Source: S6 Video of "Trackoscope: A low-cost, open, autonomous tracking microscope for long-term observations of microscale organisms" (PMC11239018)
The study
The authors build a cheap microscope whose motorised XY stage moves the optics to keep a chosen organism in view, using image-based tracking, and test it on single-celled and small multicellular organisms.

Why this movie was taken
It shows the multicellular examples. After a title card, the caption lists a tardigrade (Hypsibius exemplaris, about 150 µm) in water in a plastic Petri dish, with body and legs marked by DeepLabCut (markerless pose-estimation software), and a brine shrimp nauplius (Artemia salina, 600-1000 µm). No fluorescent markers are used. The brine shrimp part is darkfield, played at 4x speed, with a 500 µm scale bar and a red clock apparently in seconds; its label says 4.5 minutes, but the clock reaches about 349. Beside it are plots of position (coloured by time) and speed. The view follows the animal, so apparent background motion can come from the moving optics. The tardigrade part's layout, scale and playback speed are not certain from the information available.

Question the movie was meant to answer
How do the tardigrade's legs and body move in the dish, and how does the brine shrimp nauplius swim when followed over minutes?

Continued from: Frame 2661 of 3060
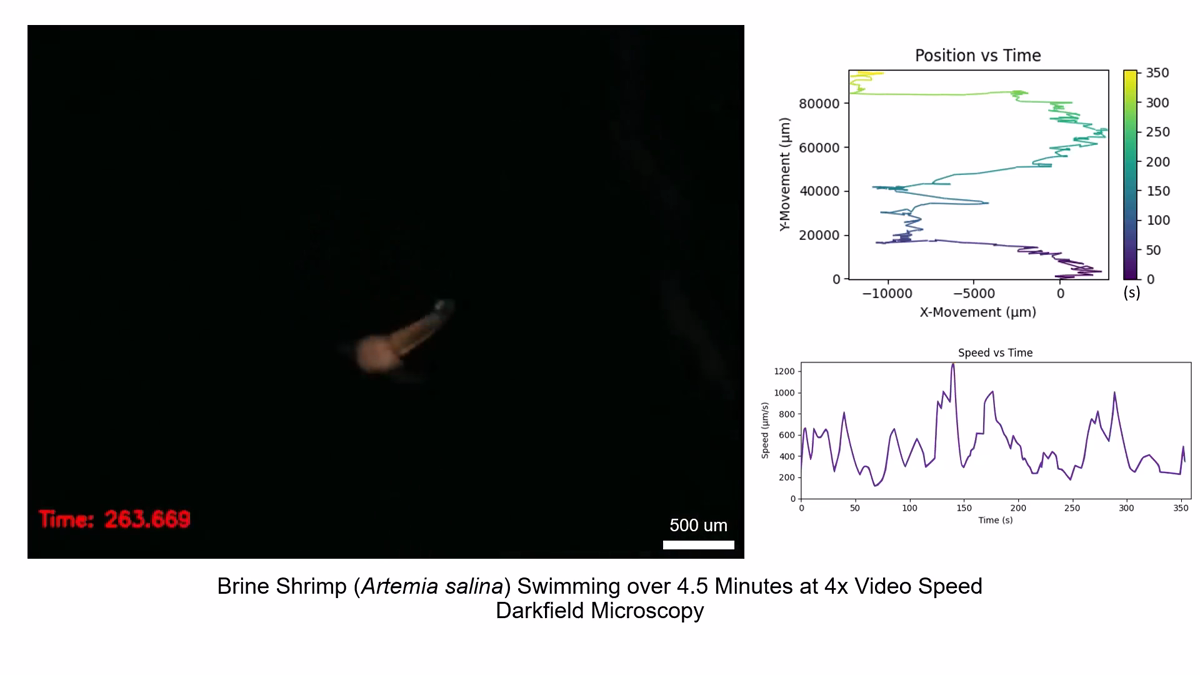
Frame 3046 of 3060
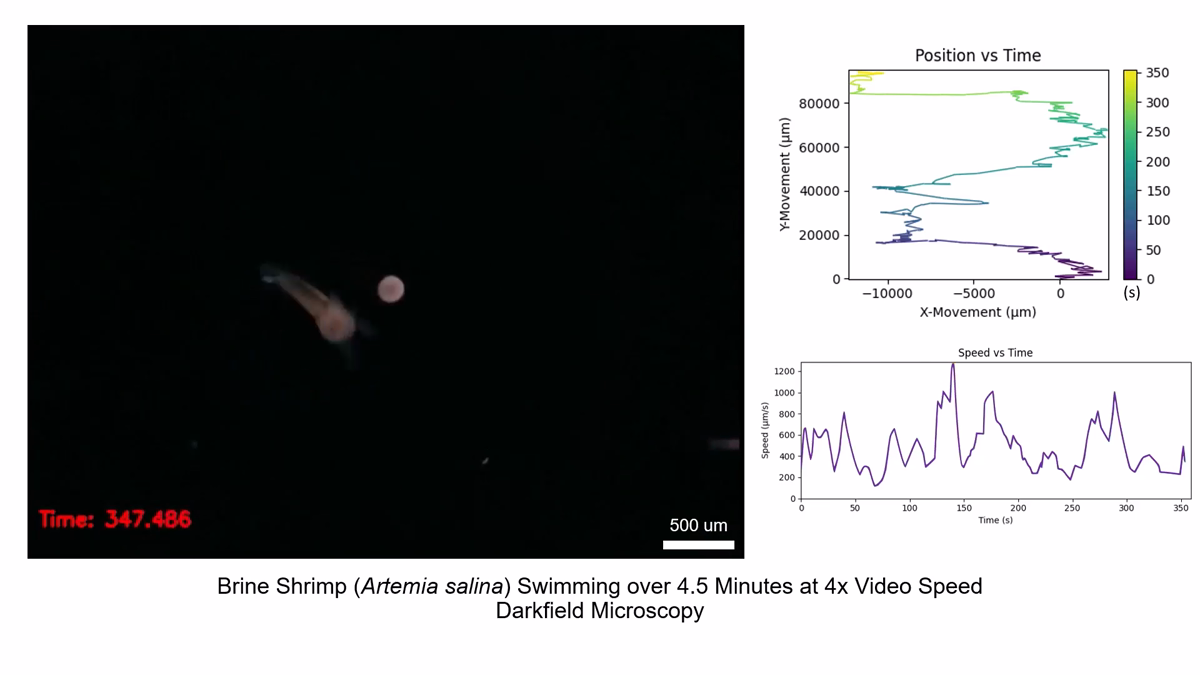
The larva alternates between a fast directed run and slower, winding swimming. Its plotted speed climbs to about 820 µm/s near 274 s and 1,000 near 289 s, and the path track shows a nearly straight stretch of roughly 9 mm at about that time. From about 286 to 296 s the head holds a much steadier direction than at any other time in this recording, so the run probably comes from balanced left and right strokes as well as vigorous ones. Two other larvae are in view at 289 s, early in the run, so an encounter could have prompted it, but none need have.

Speed then falls to about 250 µm/s by 307 s and stays below about 420 until a late rise to 490. The head goes back to swinging widely within each 1.4 s, and between about 318 and 345 s the larva shifts only about 1.7 mm relative to a nearby sphere. Slow travel here is therefore active looping, perhaps with weaker strokes, rather than rest or paralysis. Similar slow phases followed by recovery occurred earlier, which suggests changing neural drive more than exhaustion.

Smooth, limbless spheres about 190-220 µm wide appear from about 293 s, supporting the cyst reading. One lies about 0.4 mm from the head at 347 s.

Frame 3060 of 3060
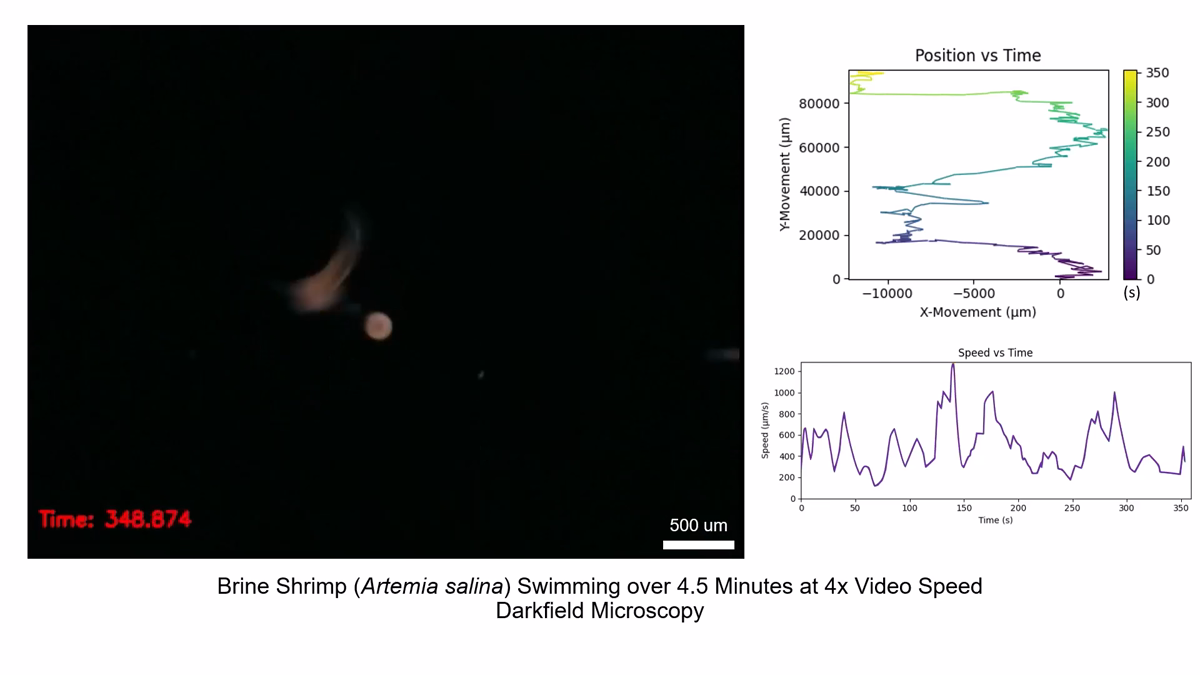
The larva turns again, swinging its head by roughly 80-90° in 1.4 s, an ordinary amount for it, while its trunk goes from nearly straight to a smooth arc. The trunk is concave toward the side it turned to, so longitudinal muscles there are probably shortening to help steer, alongside unequal antennal strokes. The blur fits rapid movement but hides the stroke itself.

The turn is away from the nearby sphere, which stays about 0.45 mm from the head, with an antenna now reaching close to it. Avoidance is possible, but contact is not resolved and similar turns occurred without neighbours.

The limbless sphere shifts roughly 0.9 mm against the background specks, in broadly the same direction as the larva's head, which shifts about 0.4 mm. It is probably carried by moving water, from a current or the larva's own stirring, so some of the plotted travel may be drift rather than rowing.

The clock and animal then hold still because the final picture repeats, so the larva has not stopped swimming.

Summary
Two small animals turn muscle work into travel differently. The tardigrade (frames 50–1492, captioned real time) probably shortens flank muscles against its fluid-filled cavity to bend, while its legs work against the dish. By frame 435 its rear comes free of a hold. Its body centre then gains about 40 µm by frame 820, after an abrupt contraction that brought no progress, and about 65 µm more by frame 1205. By frame 1492 it compresses, pivots about its rear by roughly 40° and stretches along the new heading.

The Artemia larva (clock 0–349 s) probably rows with its second antennae and steers by unequal strokes, perhaps helped by trunk flexion. It loops almost continuously: its head typically points about 90° away after only 1.4 s. Plotted speed falls to about 120 µm/s near 68 s, peaks near 1,280 at 140 s, and rises again to 1,000 at 176 and 289 s after slow phases. The bursts near 39, 140 and 289 s coincide with steadier heading, while in slow phases the larva circles near fixed objects. These recoveries argue against lasting exhaustion.

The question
The movie answers partly. For the tardigrade, frames 435–1492 show that progress is intermittent: the head reaches or swings, the trunk bends, shortens and extends, and the rear follows late. They support hind legs that hold and release, but passive dragging is possible. One back-to-front wave of third, second and front leg swings is visible on one flank after the turn; it matches the usual order but does not establish a gait.

For the larva, frames 1506–3060 and the plots show variable-speed swimming, with short straight runs among rapid looping, over about 349 s rather than the labelled 4.5 minutes. Individual antennal strokes and the sense of the loops are unresolved, so the propulsive mechanism is only inferred. Travel seems to depend on how long heading is held as well as on stroke effort.

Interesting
First, a pale extension holds the tardigrade's rear for most of frames 50–361, then lets go by frame 367. It is probably a hind leg, since both hind legs later take the same shape; it could be gripping or stuck to debris. Confidence in a hold is high, in active grip low. Side-view imaging of the claws on smooth and textured surfaces would distinguish these.

Second, the plotted track advances about 95 mm along one axis despite constant turning, but landmarks do not fully support it: between about 215 and 264 s the larva shifts only about 4 mm past a motionless neighbour while plotted position climbs about 12 mm. Shared drift, water flow or stage calibration could explain this, and phototaxis is not needed. Confidence in the mismatch is moderate, in any cause low. Tracer beads, a calibrated stage and a rotated light would separate them.

Third, the long, slender trunk suggests a metanauplius, though no limb buds are resolved, and its curvature during turns may help steering. Confidence is moderate for stage, low for steering. Staged larvae filmed at several hundred frames per second would show whether bending precedes turns and whether left and right antennae beat evenly during straight runs.

